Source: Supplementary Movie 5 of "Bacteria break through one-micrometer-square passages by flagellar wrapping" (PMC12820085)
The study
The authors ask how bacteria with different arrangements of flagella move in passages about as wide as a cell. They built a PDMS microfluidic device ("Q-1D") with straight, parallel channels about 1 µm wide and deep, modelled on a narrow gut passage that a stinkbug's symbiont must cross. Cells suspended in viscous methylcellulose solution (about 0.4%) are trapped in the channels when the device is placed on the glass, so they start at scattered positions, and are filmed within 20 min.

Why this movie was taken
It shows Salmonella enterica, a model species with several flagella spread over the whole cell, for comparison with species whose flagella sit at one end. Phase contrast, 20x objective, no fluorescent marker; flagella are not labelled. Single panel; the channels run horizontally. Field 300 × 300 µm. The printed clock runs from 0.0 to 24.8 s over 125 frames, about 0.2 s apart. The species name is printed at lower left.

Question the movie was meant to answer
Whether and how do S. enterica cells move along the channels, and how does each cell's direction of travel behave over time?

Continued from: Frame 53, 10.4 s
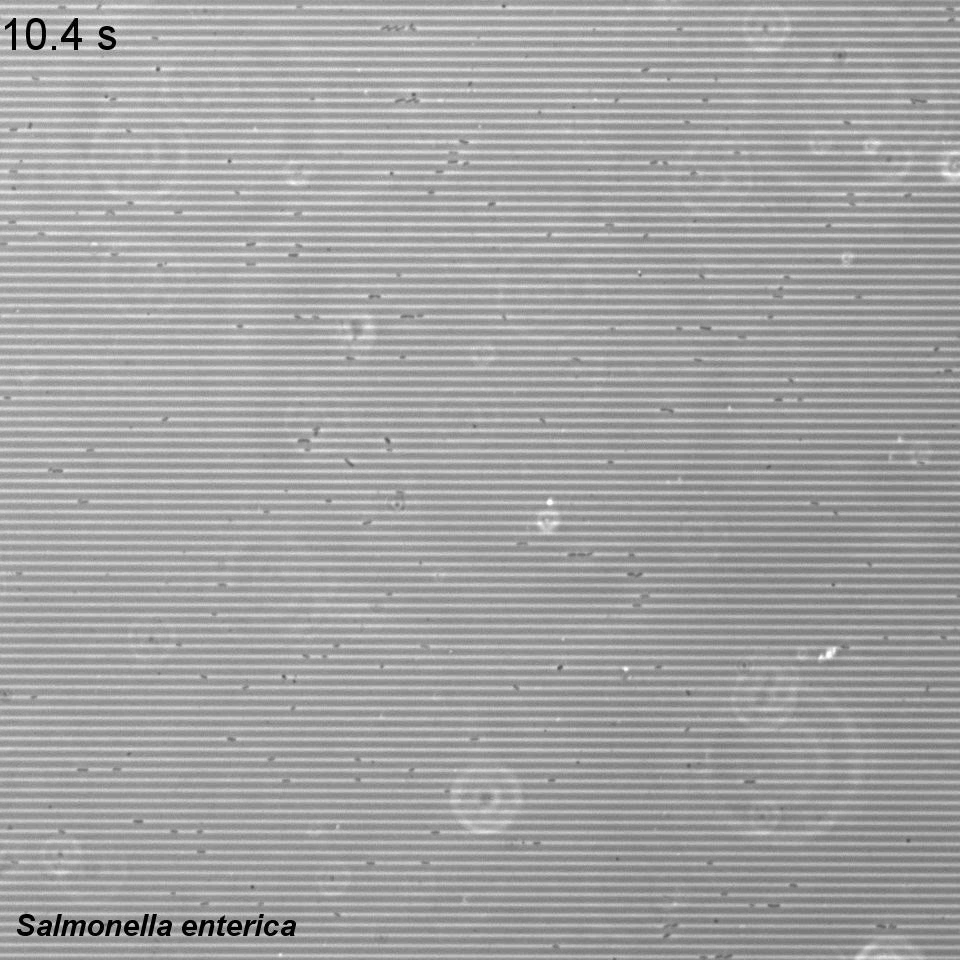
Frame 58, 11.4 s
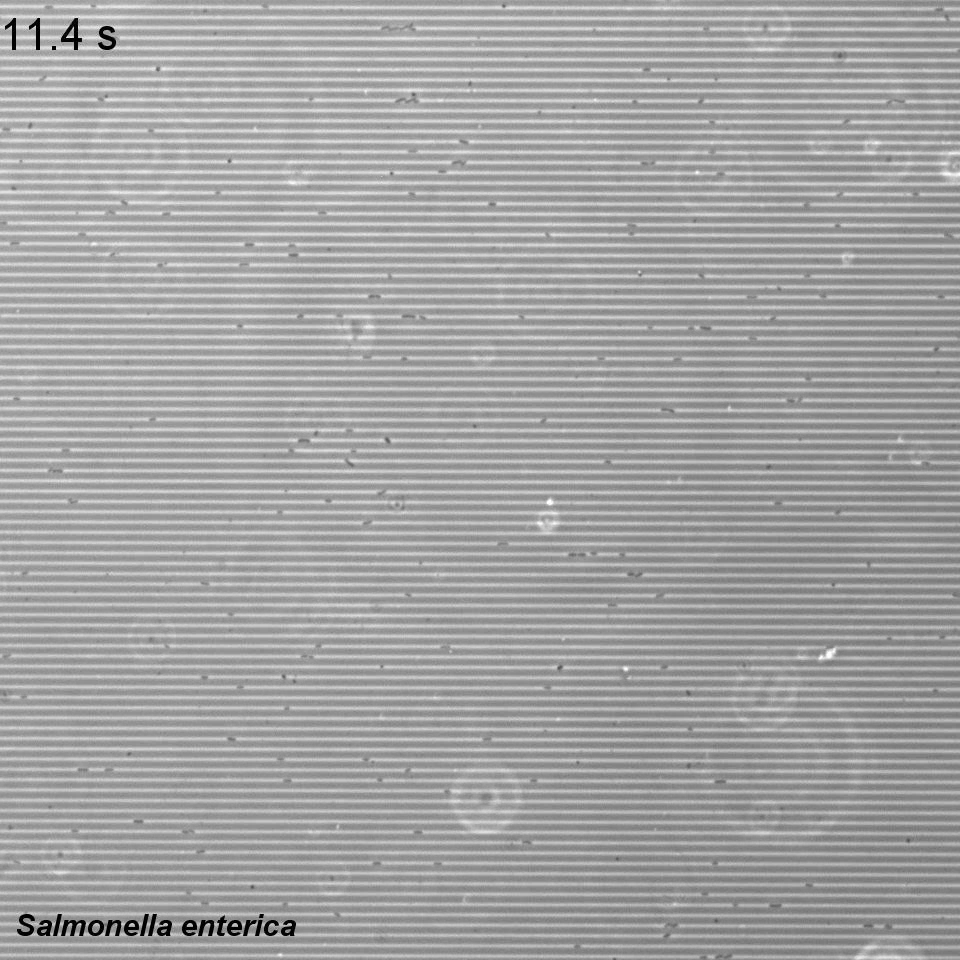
Both *Salmonella* cells that parted earlier have now reversed in mid-channel with nothing touching them, which confirms that contact is not required to change heading. Instead of moving farther apart, they swim back toward each other, one by about 8 µm and the other by 6-7 µm, shrinking their gap from 38 to about 23 µm. The second hovers for roughly 0.4 s near 10.8 s, then returns at about 10 µm/s. The first paused before its return began. Slowing, pausing and coming back fits motors switching, the bundle loosening, and a new bundle forming at the opposite pole, although the flagella are unseen.

Farther along that channel, another pair closes from about 17 to 12 µm, but not by steady approach: one of them also turns back near 10.8 s, while still some 11 µm from its neighbour, which keeps coming until about 11.2 s. In two other channels, approaching cells reach contact and have not separated, so contact again triggers no immediate retreat.

Most free swimmers keep their heading, the fastest covering about 13 µm. The oblique cells remain in place.

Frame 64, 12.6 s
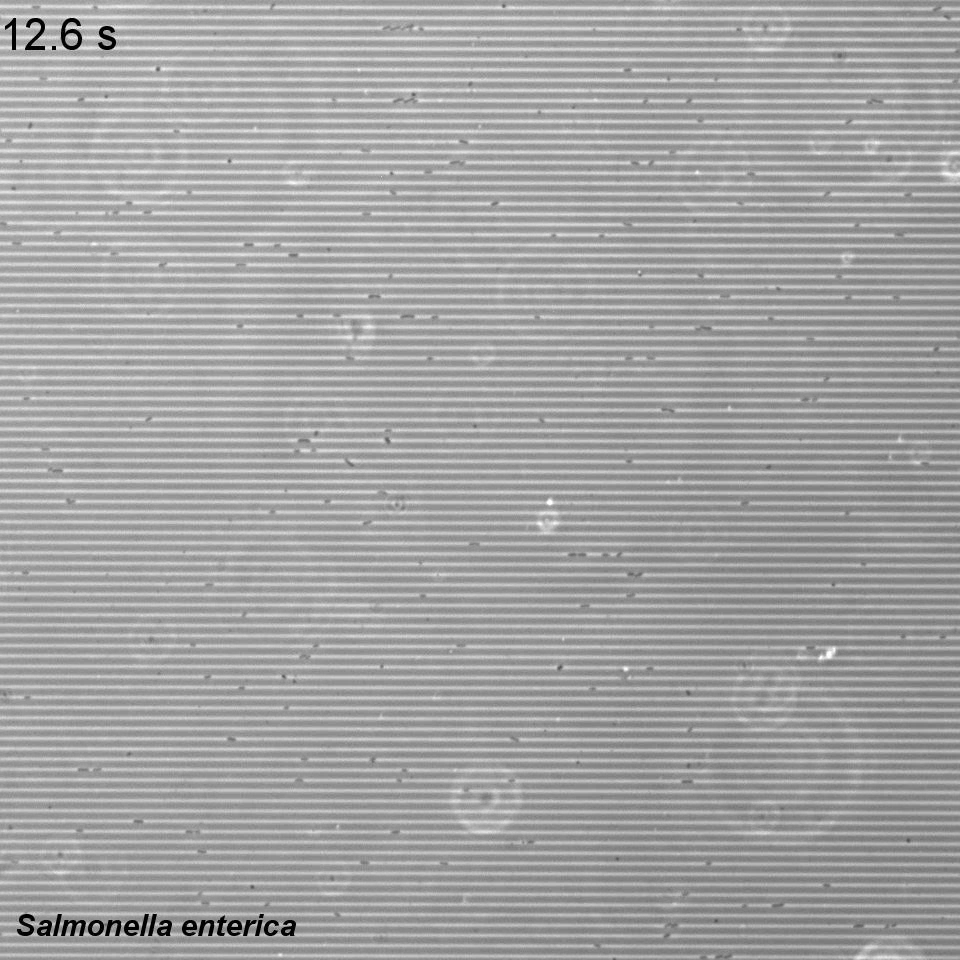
The earlier mid-channel reversals prove lasting: the *Salmonella* pair that turned back keeps converging steadily, each cell covering about 8-9 µm and shrinking their gap from 23 to 6-7 µm. Nearly 2 s of sustained return is more than a jostle, so each cell probably re-formed a bundle at its opposite pole.

Farther along that channel, the slowly converging pair now lies about 25 µm apart instead of 12, because both cells have turned back. They never met: their centres came no closer than about 10 µm, and since then they have withdrawn by about 5 and 8 µm. Squeezing past each other is therefore excluded, and two more reversals occur without contact. A hydrodynamic influence at this distance is possible, but isolated cells elsewhere turn just as sharply; one 18 µm from its neighbour swims about 6 µm, turns near 12.0 s and returns 8 µm.

Contact again has mixed outcomes: one touching pair travels about 4-5 µm the same way, either swimming in file or with one pushing the other, while another opens a gap of about 5 µm.

Most free swimmers hold their heading, the fastest covering 16-18 µm or more in opposite directions (13-15 µm/s). The oblique cells remain in place.

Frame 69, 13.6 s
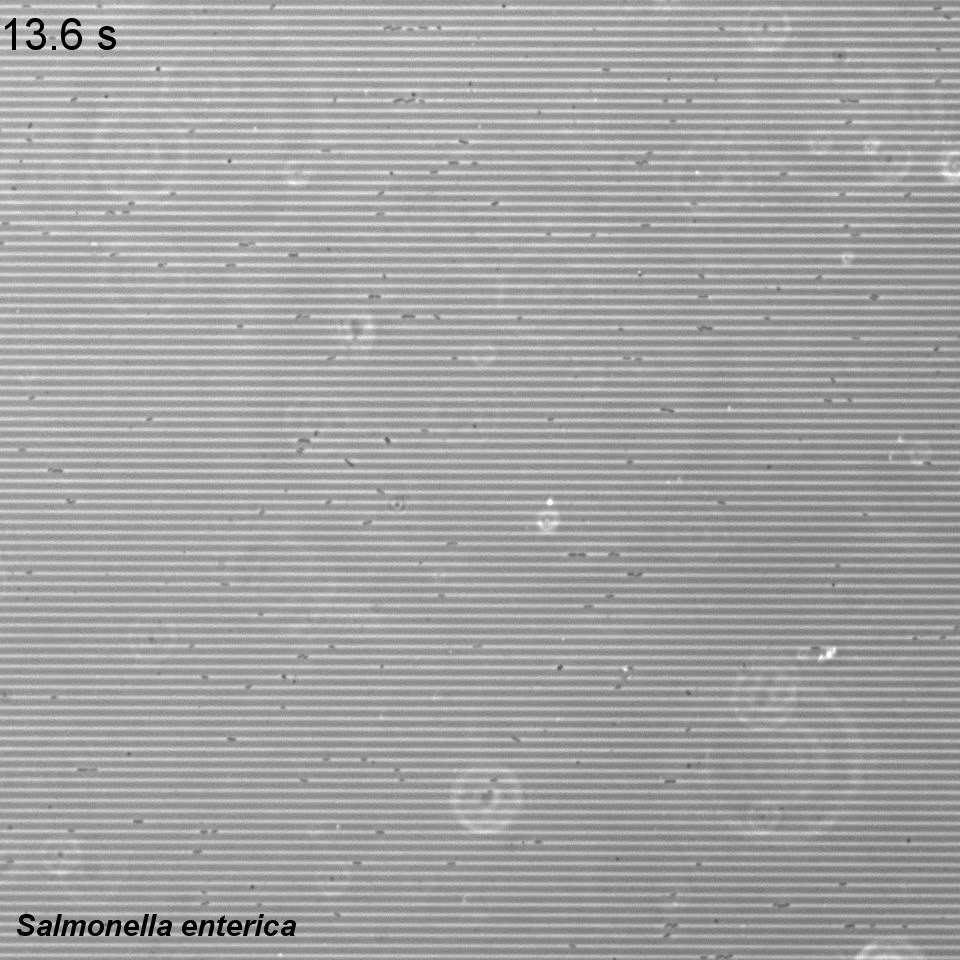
The *Salmonella* pair that turned back meets again near 13.0-13.2 s, overlapping briefly, then separates to about 4 µm by 13.6 s. Either one cell rebounded, its bundle re-forming at the other pole, or it turned while its partner squeezed past. The second reading deserves equal weight because the partner would then simply have kept its earlier speed of about 8-9 µm/s.

Farther along that channel, the pair that turned back without meeting withdraws by about 6 and 8 µm, widening its gap from 25 to 38 µm, so reoriented thrust again seems to last.

Another pair closes about 15 µm, meets near 13.2 s and is still together at 13.6 s, so contact outcomes remain mixed. Two cells in file advance about 7 and 11 µm; the leader pulls ahead, so it is self-propelled, not pushed.

Most free swimmers keep their heading at 6-12 µm/s, though a few turn untouched; one whose nearest neighbour is far away swims about 7 µm, turns near 13.2 s and returns 3 µm. The oblique cells remain in place.

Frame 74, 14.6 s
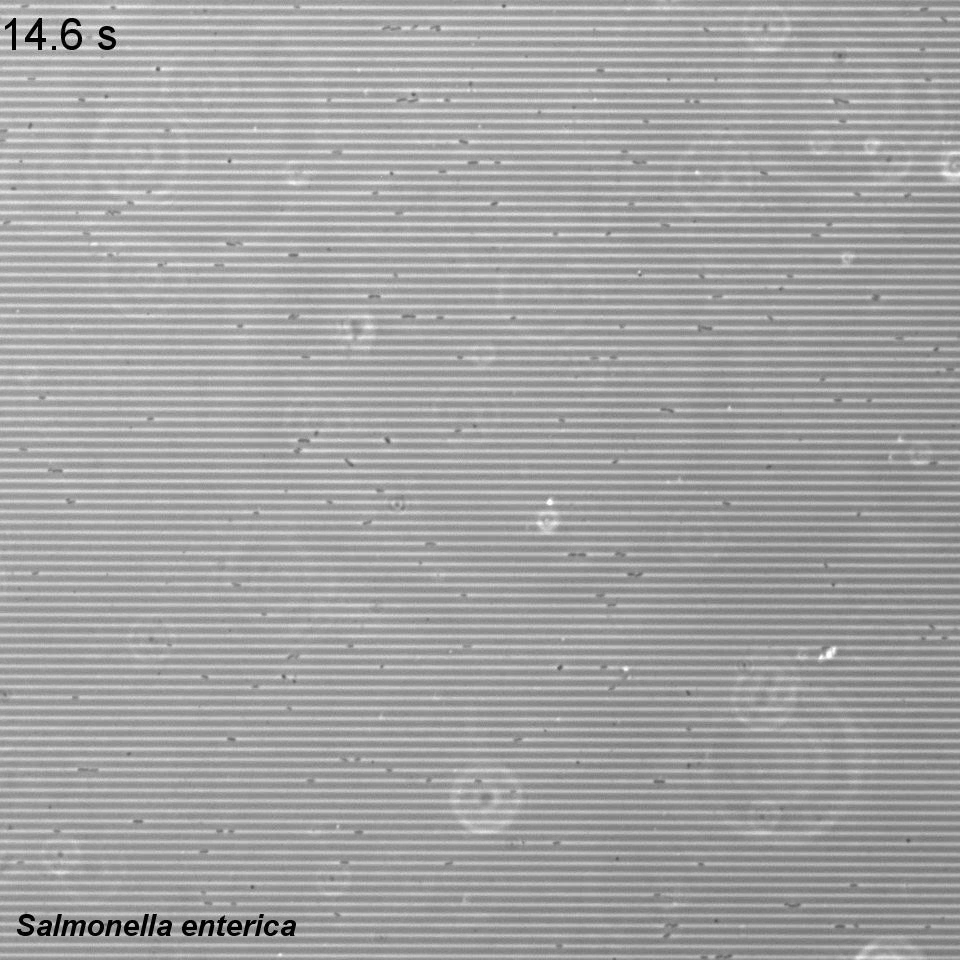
At least one *Salmonella* cell must have reversed during the recent meeting, whether or not the cells squeezed past each other. The pair that had been swimming toward each other now travels the same way, steadily, by about 10 and 8 µm. The leader pulls ahead, widening the gap from about 4 to 6 µm, so it is not being pushed. This sharpens the earlier reading: if the partner did squeeze past, the cell it left behind has since turned to follow. A bundle re-formed at the opposite pole would explain this, but whether contact caused it or merely coincided remains open.

Farther along that channel, one of the withdrawing cells continues about 8 µm. The other nets only about 2 µm because it advances about 4 µm, turns near 14.2 s and comes 2 µm back, with its nearest neighbour over 30 µm away: another spontaneous reversal, one of about seven among nearly 100 moving cells in this second.

Elsewhere, two approaching pairs narrow their gaps from about 12 to 4 and 7 to 2-3 µm. Most other swimmers hold their heading at 4-7 µm/s, and the oblique cells remain in place.

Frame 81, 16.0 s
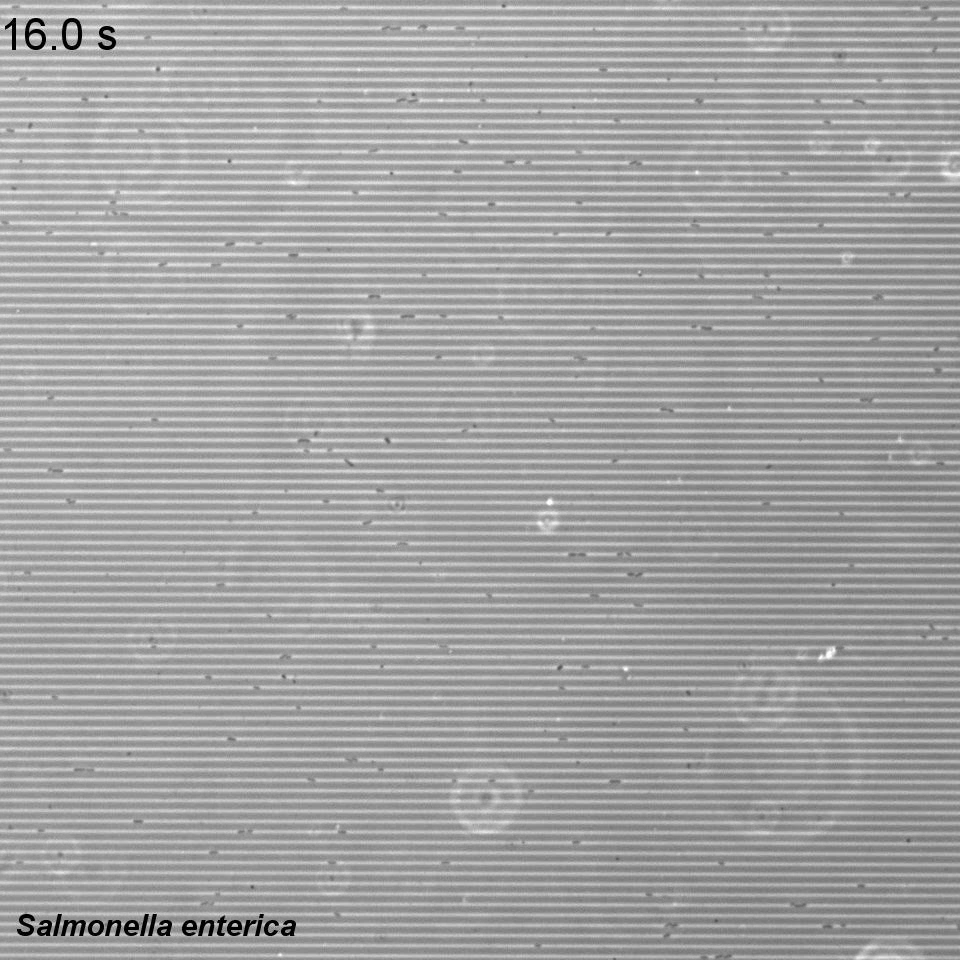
*Salmonella* cells in file collide when a leader turns round as well as when it slows. In one channel two cells swim the same way about 6 µm apart until about 15.4 s; the leader then turns with nothing touching its front, comes back 2-3 µm, and meets its oncoming follower nearly head-on by 16.0 s. A loosened bundle that re-forms at the opposite pole would do this. Another file still travels together, but the follower is faster (about 12 against 10 µm), so thrust also varies within one run.

Contact outcomes remain mixed. Elsewhere one swimmer advances about 8 µm onto a stationary neighbour, while one member of a touching pair leaves by 6-7 µm and its partner stays. Only one cell need have redirected its thrust there.

Unobstructed cells cover 12-15 µm (about 9-10 µm/s) in either direction. About nine of 96 moving cells turn back untouched; the clearest swims about 3 µm, turns near 15.0 s and returns 9 µm, with its neighbour over 90 µm away. The oblique cells remain in place.

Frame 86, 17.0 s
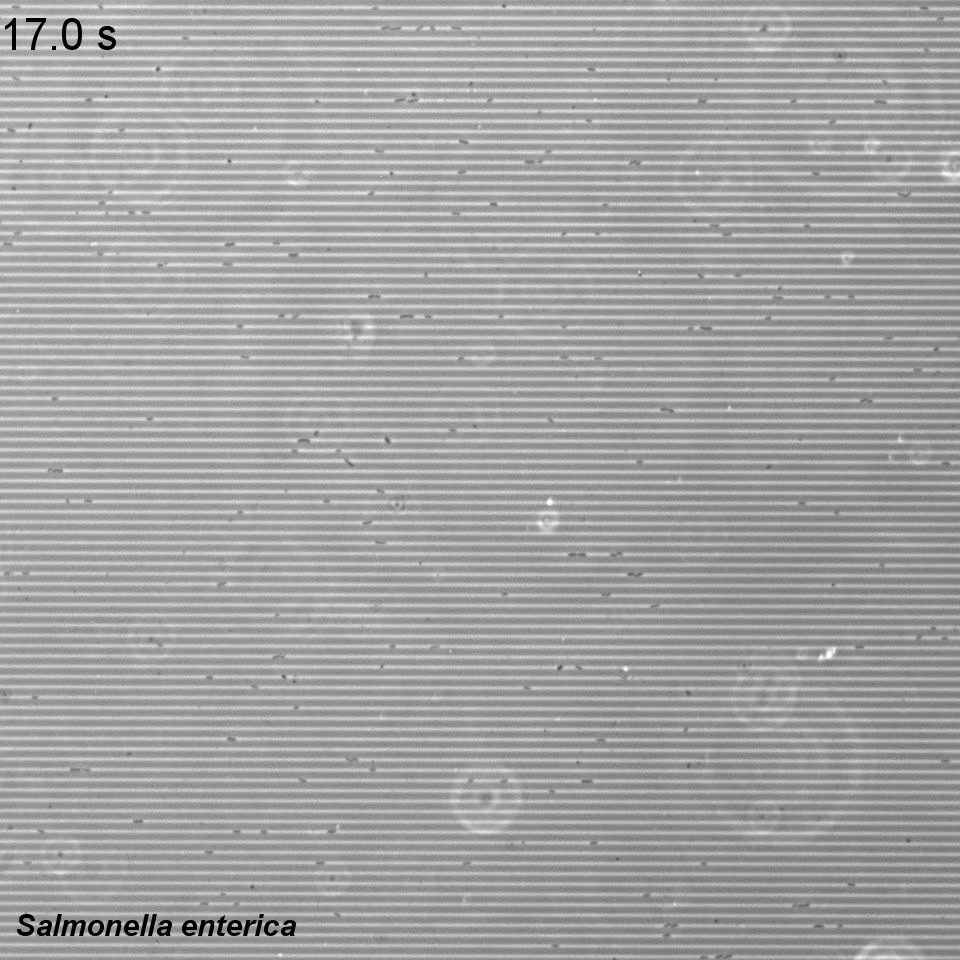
Two *Salmonella* cells appear to squeeze past each other, so a meeting need not make either cell reverse. They lie partly end to end at 16.0 s, merge at 16.2 s into one compact dark body scarcely longer than a single cell but thicker across the channel, lengthen again at 16.4 s and then separate to about 11 µm by 17.0 s. End-to-end blocked cells could not shorten that way, so the bodies overlap side by side or one above the other. After parting, cells leave in the two directions in which they had arrived, the faster still moving the way the oncoming follower was going, as expected if their original bundles kept pushing. Sliding together and then both backing out remains possible here, because the two cells look alike, but in an earlier meeting cells of different contrast did pass. Parting after contact is therefore weak evidence for reversal; the contact-free turns are the stronger.

Another touching pair instead leaves in file: the rear cell covers about 8 µm while the leader pulls some 7 µm ahead. Free swimmers mostly hold their heading, covering 8-13 µm in either direction, while about nine of some 90 movers turn back untouched, one returning about 10 µm. The oblique cells remain in place.

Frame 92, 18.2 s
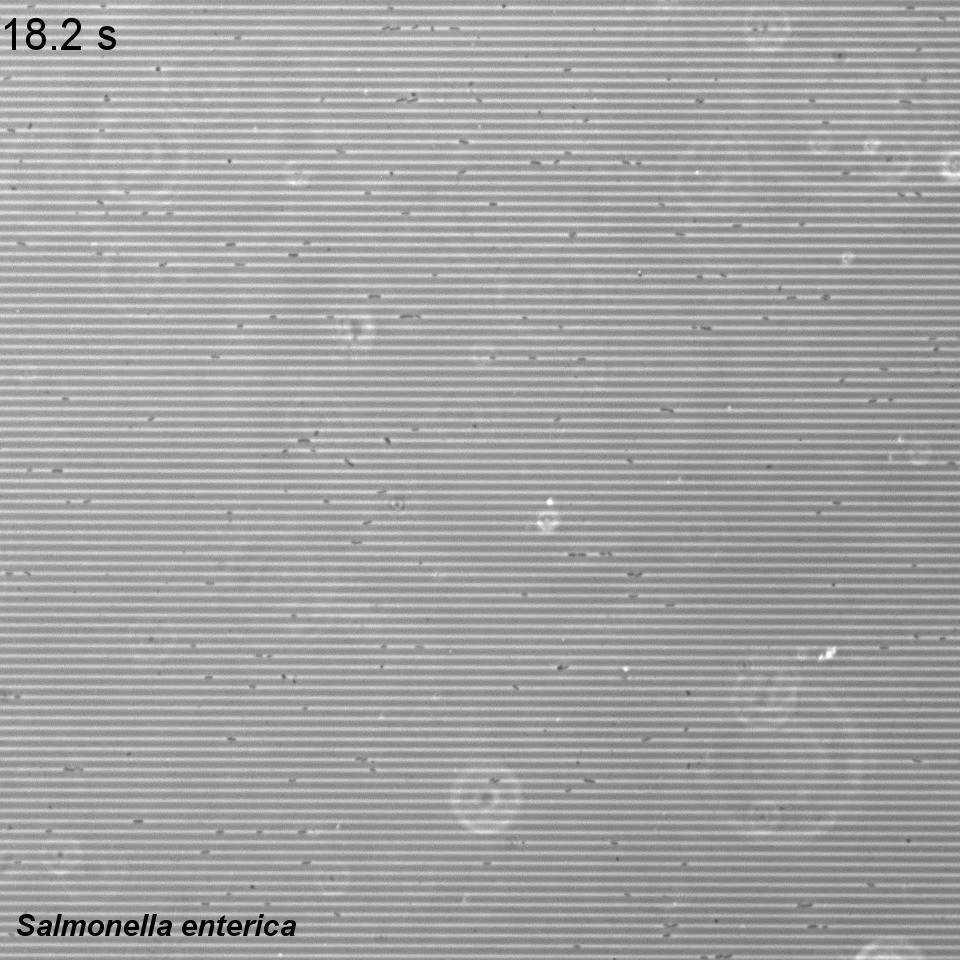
Two more *Salmonella* pairs now overlap instead of stopping end to end, which strengthens the case that these channels do not always block a meeting cell. In one pair, a swimmer closes about 5-8 µm on a nearly stationary neighbour and meets it near 17.6 s. By 18.0-18.2 s they form one compact, very dark body about as long as a single cell. In another channel, two cells some 10-11 µm apart likewise merge into a body barely longer than one cell. The bodies probably lie side by side or stacked, perhaps because the soft PDMS walls give slightly while the bundles keep pushing. Neither pair has separated, so these cells may pass, jam or back out.

Elsewhere, two touching pairs part, leaving about 5-6 µm between centres; identities are uncertain, so this need not mean reversal. Many free swimmers hold their heading, the fastest covering about 15-18 µm (12-15 µm/s) in opposite directions, but about nine of 100 movers reverse with no neighbour near. The clearest swims 9 µm, turns near 17.8 s and returns 4 µm, so runs of some seconds keep ending without collisions. The oblique cells remain in place.

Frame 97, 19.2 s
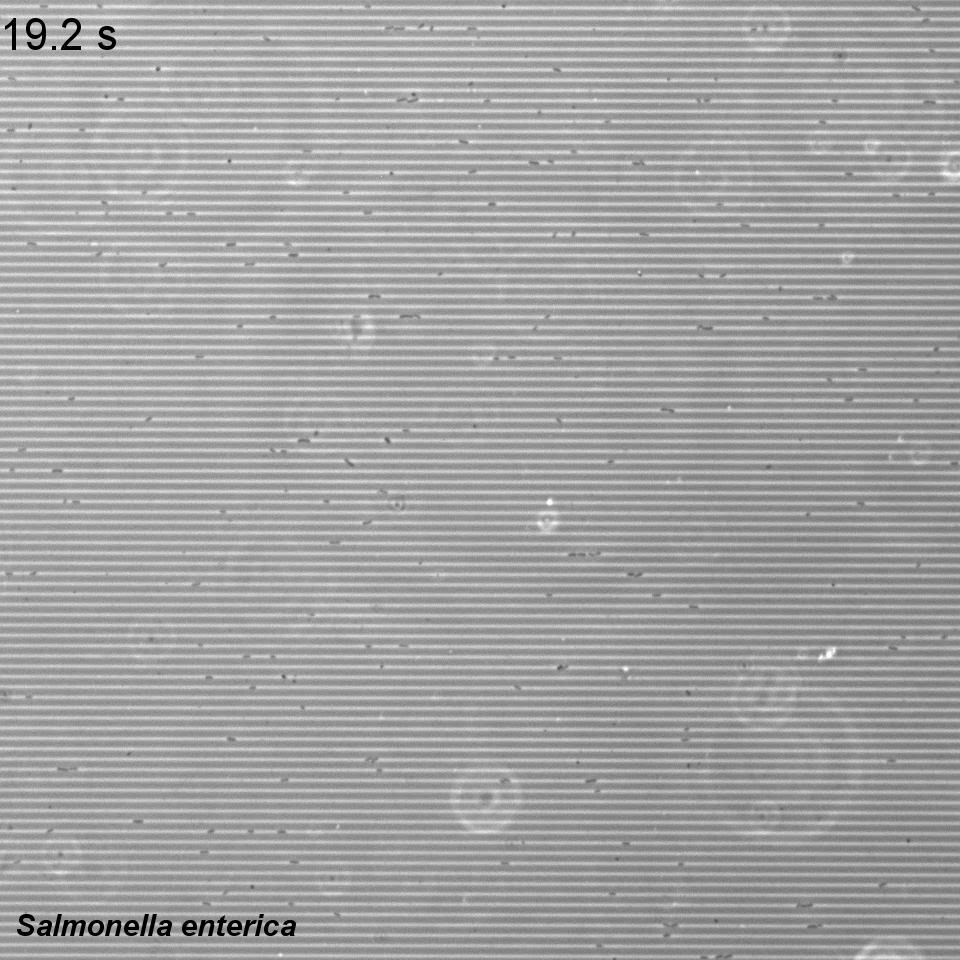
Overlap between *Salmonella* cells can end within about a second, so sharing a channel does not always jam them. One compact body lengthens near 18.6 s and resolves into two cells by 18.8 s; one stays almost still while the other moves away, leaving about 5-6 µm between centres at 19.2 s. The slightly darker cell had been on one side before the merger and is now on the other, and the departing cell still swims the way it came, so they most likely passed each other with the departing cell's bundle pushing throughout.

Elsewhere, two nearby cells swim apart, covering about 7-8 µm each and widening their gap from 5 to 21 µm, too far for elastic recoil. Crowding can also obstruct movement: two cells advance about 4 µm onto another pair and form a tight four-cell row.

Free swimmers mostly hold their heading, one covering about 12 µm at an even rate. About four of some 90 movers turn back in open channel; one with over 100 µm to its neighbour swims 3 µm, turns near 18.6 s and returns 4 µm. Two cells in file advance 7-8 µm together, and the oblique cells remain in place.

